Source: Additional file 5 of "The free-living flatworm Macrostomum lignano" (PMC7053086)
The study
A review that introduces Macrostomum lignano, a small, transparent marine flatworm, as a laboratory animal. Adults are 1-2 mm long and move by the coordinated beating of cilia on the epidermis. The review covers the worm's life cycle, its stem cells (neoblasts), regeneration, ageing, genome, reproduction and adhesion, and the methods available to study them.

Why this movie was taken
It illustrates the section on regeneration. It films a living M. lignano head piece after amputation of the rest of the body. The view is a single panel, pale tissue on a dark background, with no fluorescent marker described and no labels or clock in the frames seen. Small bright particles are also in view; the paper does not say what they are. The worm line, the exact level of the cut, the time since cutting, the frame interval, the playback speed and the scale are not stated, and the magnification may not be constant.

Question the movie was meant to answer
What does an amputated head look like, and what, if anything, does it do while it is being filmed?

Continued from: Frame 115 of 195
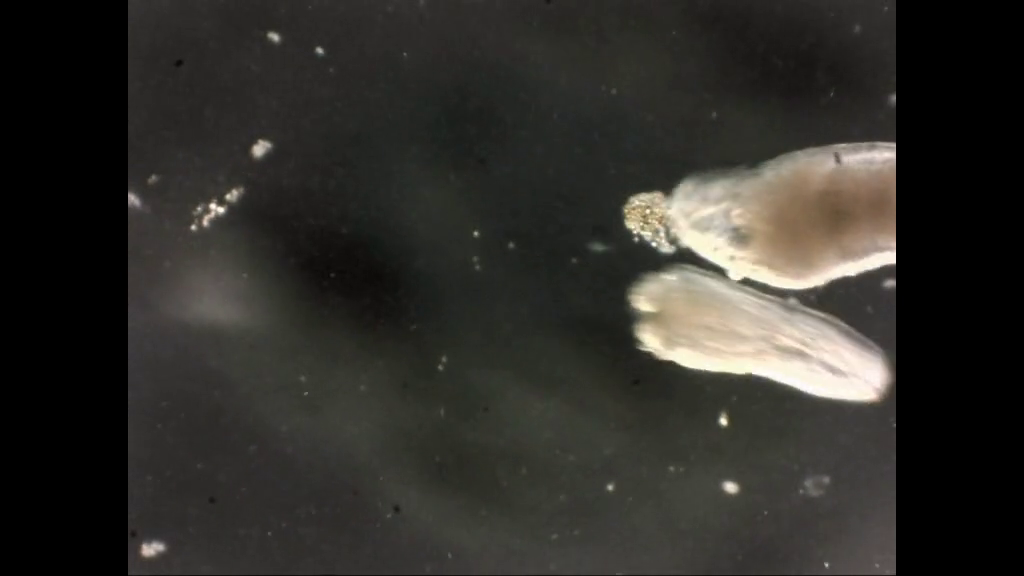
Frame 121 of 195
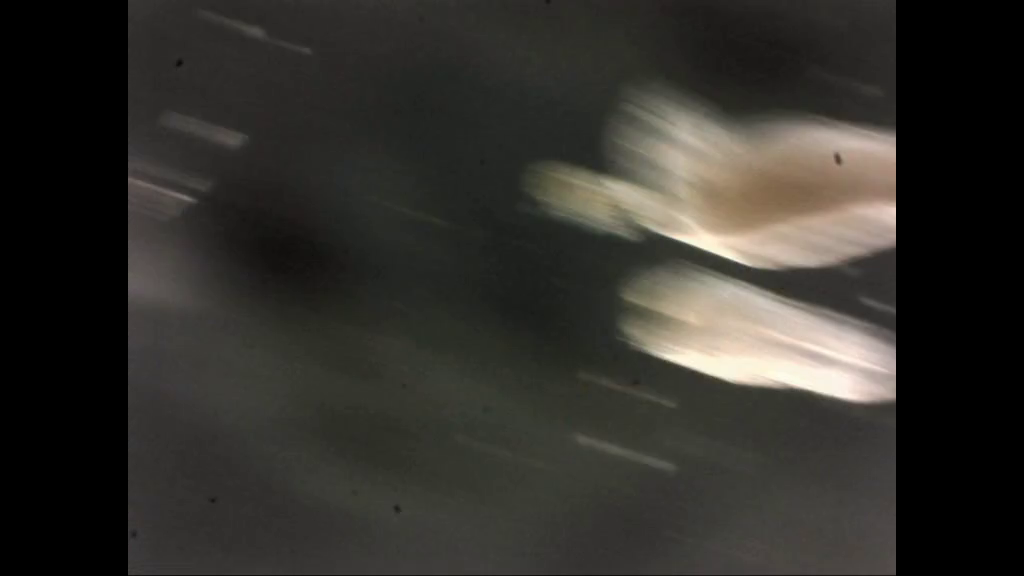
The second animal parts from the material it expelled: its broad body draws back slightly and its front swings aside, away from both the clump and the severed head. The clump stays put among the particles while a clear gap opens beside it; the front then arches and re-extends obliquely, with a crease on the inside of the bend. Longitudinal muscle probably contracts on that side. As the front clears, the clump proves to have two parts, the granules and a paler translucent mass behind them. The paler part could be mucus or gut material, and may have been released last or merely hidden until now. The pieces hold together, perhaps in mucus. Clean separation from a mobile front, with much of the brown core retained, suits egestion of part of the gut contents better than a leaking wound, though the mouth remains unresolved.

The head meanwhile glides another quarter of its length, and its rostrum leaves the field without an evident response to the expulsion. Its wound stays cleft. The final backward sweep of both animals and the particles is the operator moving the field, and the resulting smear makes clump and front appear to touch again.

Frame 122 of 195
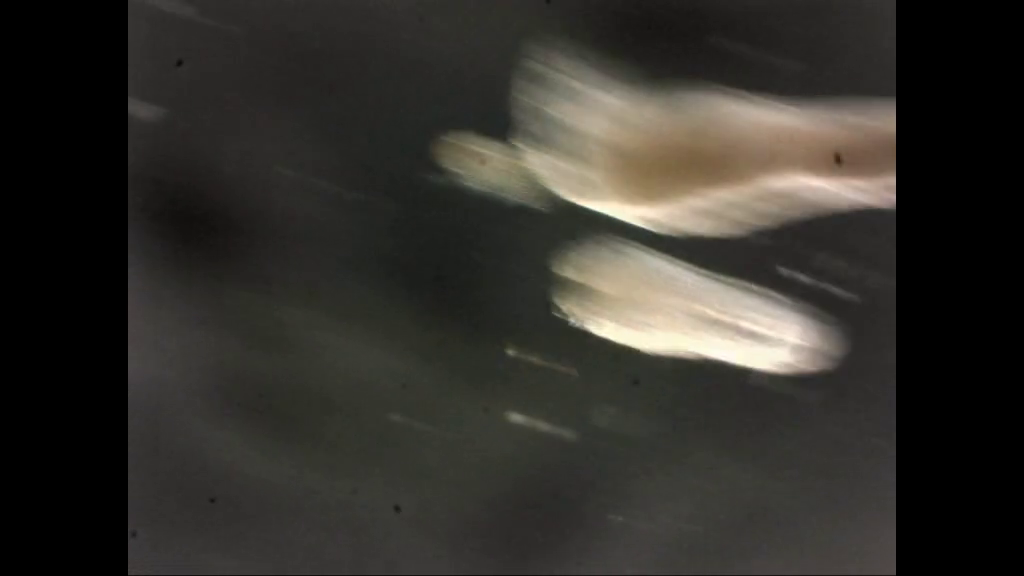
Little biology changes here: most of the displacement is the operator's, and both animals sweep backward with the particles relative to the head's heading. The severed head moves back very slightly less than the particles do, consistent with continued slow gliding, though the difference is close to the measurement error. Its rostrum comes back into view, smooth and rounded, on a nearly straight body with no sign of a new turn or contraction. The wound keeps its cleft, and the corner fringe reappears as the smear eases.

In the second animal, the notch between the front and the brown core looks shallower. Longitudinal muscle may be relaxing the bend made as it swung aside, but less blur could look the same. The expelled granules travel with the particles as one compact mass, so they are being carried passively. Their edge still meets or overlaps the front even with less smear, so renewed contact or a mucus tether is also possible.

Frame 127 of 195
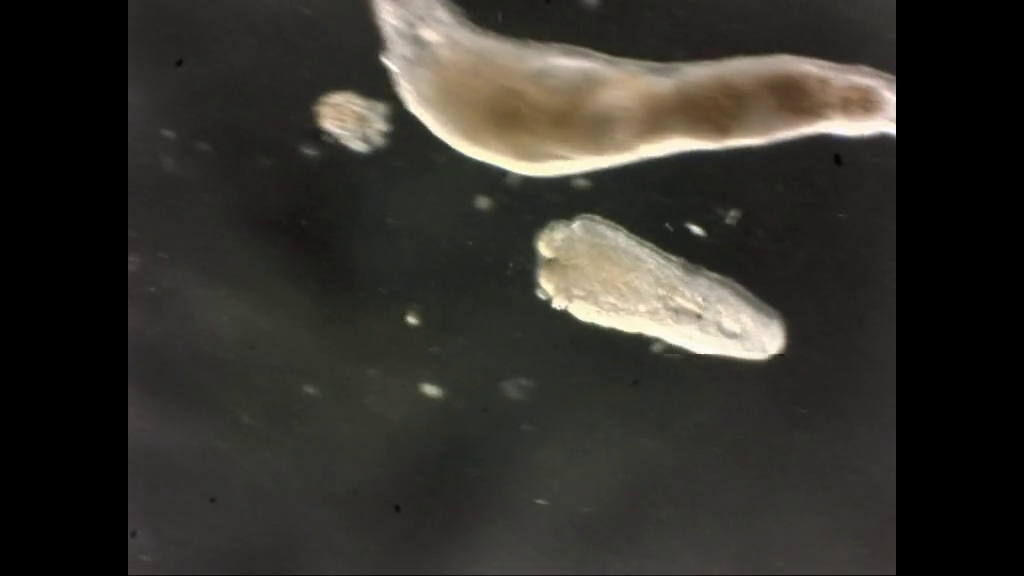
The severed head keeps gliding rostrum-first, straight and at constant length. Once the operator's shift is discounted, its rostrum and cut end both advance about a quarter of the body length past the particles. Without a bend, shortening or travelling wave, cilia are again the likely motor, with body-wall muscle merely holding posture. With less smear, small dark spots, probably the eyes, sit behind the tapered tip. The rounded outline ahead of them cannot be identified. The wound is still cleft and lobed with its corner fringe, so it shows no closure.

The second animal stays almost in place relative to the particles while its front remains arched aside, which suggests longitudinal muscle is still tensed inside that bend. A narrow gap, with no visible strand, separates it from the granules, so the contact I suspected was smear. The granules still hold together, perhaps in mucus. Its brown core remains extensive and is divided by paler zones toward the now visible tapering rear, consistent with a gut that voided only part of its contents.

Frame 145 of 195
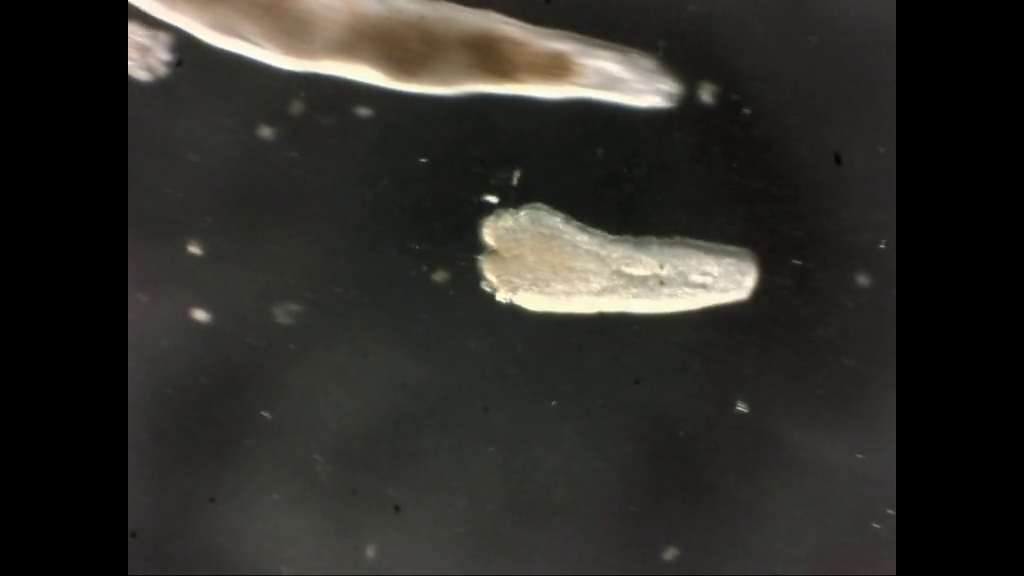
The severed head steers again without stopping, now reversing its veer away from the neighbour. Its rostrum swings first toward the neighbour's side, that flank becomes hollow, and the rear follows less far, so that the body as a whole turns by roughly 20 degrees. Both ends meanwhile advance by somewhat more than half a body length past distant particles. Longitudinal muscle probably shortens on the hollow side while cilia keep pushing. Two particles beside that flank drift toward the head while distant ones do not, so its movement, cilia or both probably stir nearby water. The new heading shows that contact caused no lasting avoidance. The wound remains cleft and fringed.

The second animal straightens and resumes advancing: its gut moves forward past the granules, and its tail then slides off a particle that stays put, so nothing indicates adhesion. The tapered, pale tail shows no obvious cut, which favours an intact worm over another fragment, although its front is out of view. The granules remain clumped.

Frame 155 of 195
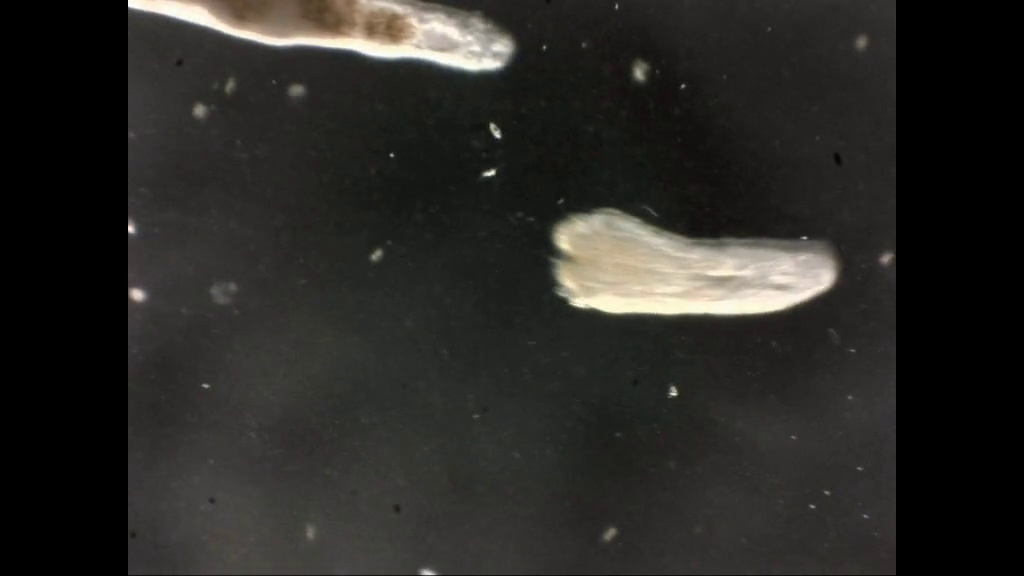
The severed head cruises on and renews its turn toward the neighbour's side. For roughly the first third of the interval the body is nearly straight, with both eyes clear behind the rostrum; the front third then bends toward that side and the flank hollows. Longitudinal muscle there probably contracts again. The whole piece still advances about half its length past the particles at a fairly steady pace, so cilia probably keep pushing while muscle steers.

The two particles beside the wounded rear drift in the head's direction of travel by roughly a quarter of its length, slowing as it leaves. That fits water dragged in the wake of the blunt cut end, extending the stirring noted earlier, though a mucus tether is possible.

The neighbour glides the opposite way, then slows without shortening, its tail end rounded and granular. It shows no sign of following the head. The wound remains cleft, with no closure.

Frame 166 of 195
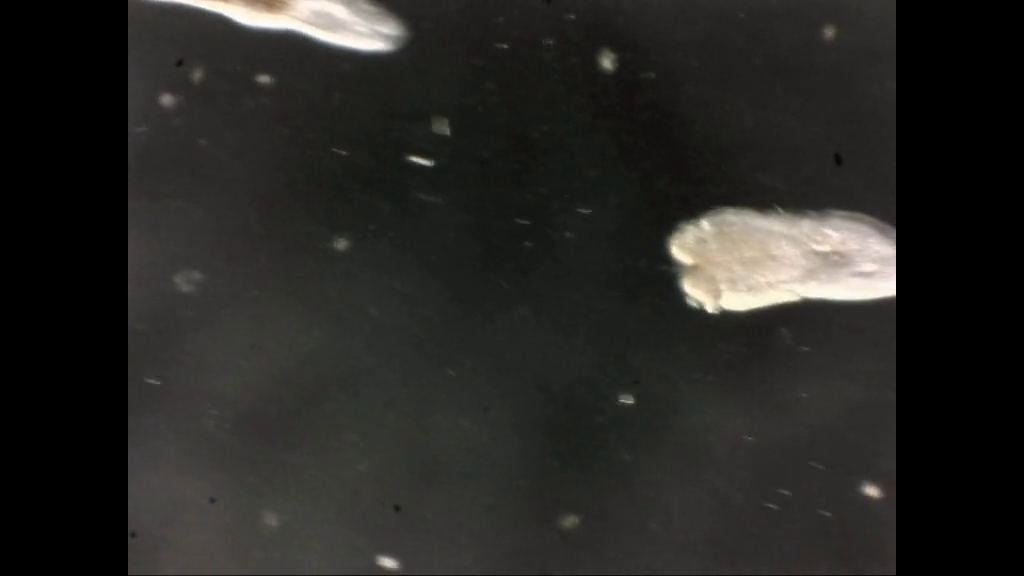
The severed head starts the expected turn toward the neighbour's side, then abandons it. Its front first curls further that way while the piece cruises past the particles. The bend then opens quickly, and the formerly hollow flank bulges while the opposite flank creases. Longitudinal muscle probably relaxes on one side and contracts on the other. The cut end covers about half a body length but slows late as the visible body broadens, which suggests contraction along the length, though the rostrum has left the field.

The cleft deepens and the lower lobe rounds up, again deformation rather than healing. A speck at the flank stays nearly in place as the head slides by.

The two particles behind the wound drift backward and then stop, so simple wake drag is not enough. Recoiling mucus or water displaced by the animals could explain this.

The neighbour resumes gliding away, tail last.

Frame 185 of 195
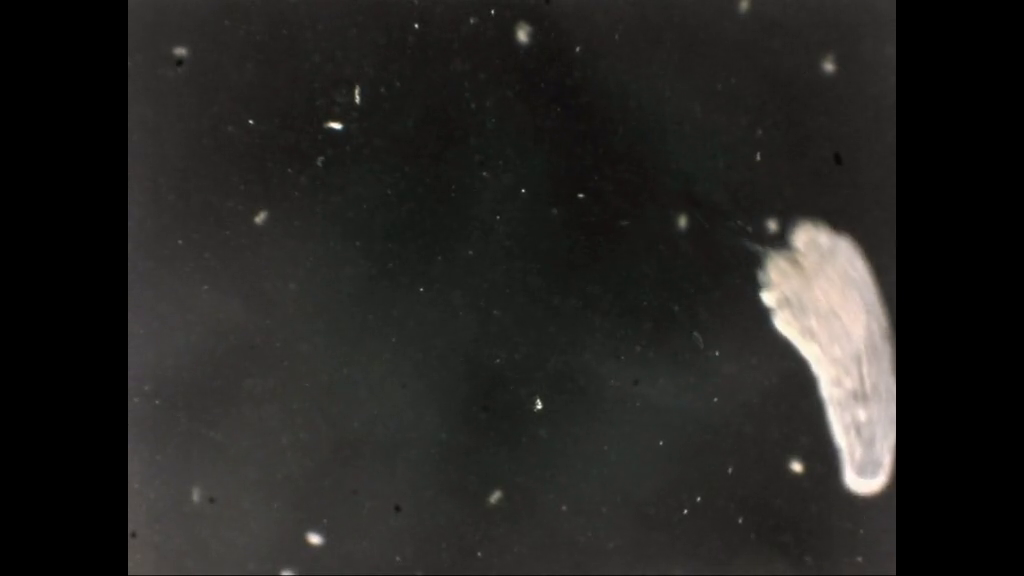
The severed head slows, shortens and makes another tight turn, roughly 75 degrees away from the side it had been curling toward. The contraction suspected last time is confirmed: the whole piece comes back into view about a fifth shorter than when cruising, and broad, with a blunt front, while the cut end advances at less than half its earlier pace. The creased flank deepens into a hinge, probably because longitudinal muscle there contracts strongly. The rostrum then re-extends on the new heading, narrowing as the piece lengthens by some 20%, which fits circular muscle squeezing, and the rear swings round last. Particles hold still throughout this phase, so the motion is the worm's own. It resembles the first stop-and-shorten turn, though here the rear slows rather than halts. The head therefore still has two ways of turning: steering while gliding, and shortening to reorient.

As the rear swings, the wound margin splays into several lobes, again deformation rather than growth, and fine strands trail from its cleft. These are probably mucus or loose tissue. They do not visibly reach the two particles that recoiled earlier, so tethering remains unproven.

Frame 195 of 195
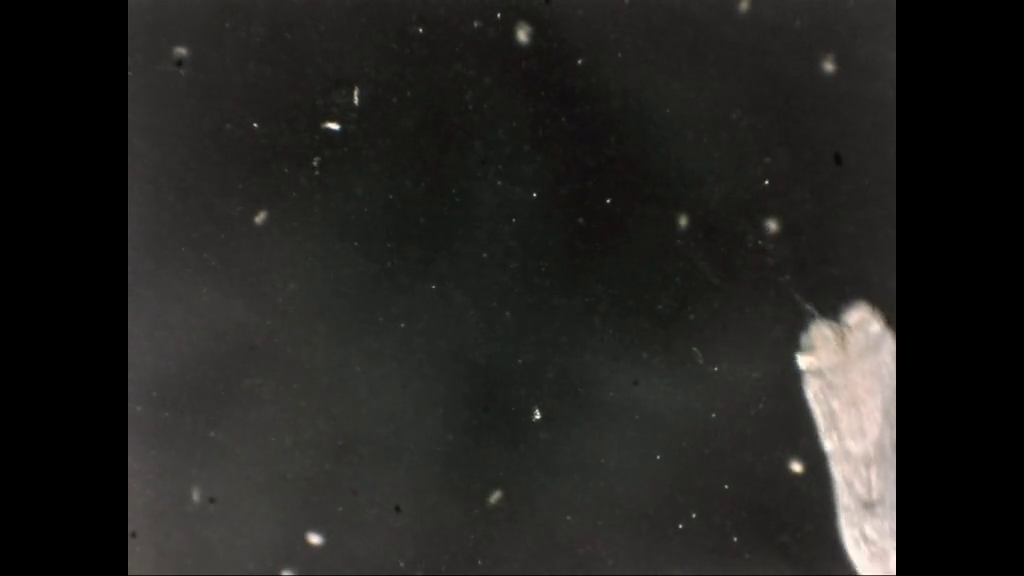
The severed head completes its stop-and-turn and resumes cruising. The bow left by the turn straightens out, probably as longitudinal muscle evens its tension between the two sides. The wounded rear falls in behind the rostrum and advances about 30% of the body length, without shortening or a travelling wave, so cilia are again the likely motor. The rostrum then leaves the field.

The splayed wound margin gathers into two rounded lobes around the cleft, still with its corner clump, confirming that the extra lobes were deformation. A fine strand, probably mucus or loose tissue, is towed from the wound. The particles that recoiled earlier hardly move, which argues against a taut tether. Smaller specks behind the wound drift toward the departing head, consistent with water being drawn into its wake.

Overall, the movie shows a head that glides, steers and reorients without its trunk. It shows no wound closure or regrowth, so regeneration itself is not seen here.

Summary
The severed head behaves as a self-sufficient locomotor unit. Eyes and a rostrum lie at one end and a cleft wound at the other (frame 1); the brain, known to lie near the eyes, is not resolved. Epidermal cilia probably provide thrust, because the head glides past particles without a travelling wave or repeated shortening. Body-wall muscle probably steers. No clock or frame interval is given, and some frames repeat, so times are frame numbers and speeds are only relative.

The head stopped, shortened and reoriented by frame 25, then steered while gliding (frames 38–57 and 69–86). It met or overlapped a second animal by frame 102, shortened, turned aside and slid past (102–109). That animal backed away from a granular mass, exposed at its front around frame 115, while the head kept gliding. The head later curved back toward the neighbour's side (127–155), abandoned that turn (by 166), then slowed, shortened, turned sharply by frame 185 and cruised away by 195. Its wound changed shape as the body deformed, but stayed cleft.

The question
The movie answers this clearly for appearance and behaviour. The head is a tapered piece with a rounded rostrum, paired eyes and a blunt, lobed cut end (frames 1 and 127). It glides rostrum-first (26–38, 109–127), bends while gliding (57, 145), and shortens by about a fifth and re-extends to reorient (25, 185). Locomotion and coordinated turning therefore persist without the trunk, although cilia, muscle and nerves are not resolved.

It answers only partly whether the head responds to its surroundings, since the turn near the neighbour began before contact (86–102). It does not show regeneration: the wound is still cleft at frame 195, and its age is unknown. In *M. lignano* cut at the tail plate, muscle contracts at the wound at once, epidermis covers it in about eight hours and a blastema is clear after a day [PMC2717932], so an early wound is plausible here but not established.

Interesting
1. The head seems to have two turning modes: bending during steady glide, and shortening then re-extending while the rear halts (25) or slows (185). This could mean that cilia and muscle are controlled separately. I am fairly confident of the behaviours, less so of the mechanism. High-speed imaging of cilia, with muscle relaxants and heads cut with or without the brain, would test it.

2. The second animal left a cohesive clump of granules and paler material (115–127). The mass already stayed fixed in the water from about frame 106 while the animal drew back, so it may have left a mouth on the underside before it was uncovered. Egestion is likely, but wound leakage is not excluded, and contact with the head as a trigger is speculative. Feeding fluorescent diatoms, imaging the mouth, and comparing isolated with touched worms would test both.

3. A fine strand trails from the wound (185–195), and nearby particles drifted forward, then recoiled (145–166). The strand could be mucus or loose tissue, and the particle motion could be water flow. I am confident of the strand, but a link to the particles is weak. Mucus-binding lectin and tracer beads around cut and intact worms would separate these.

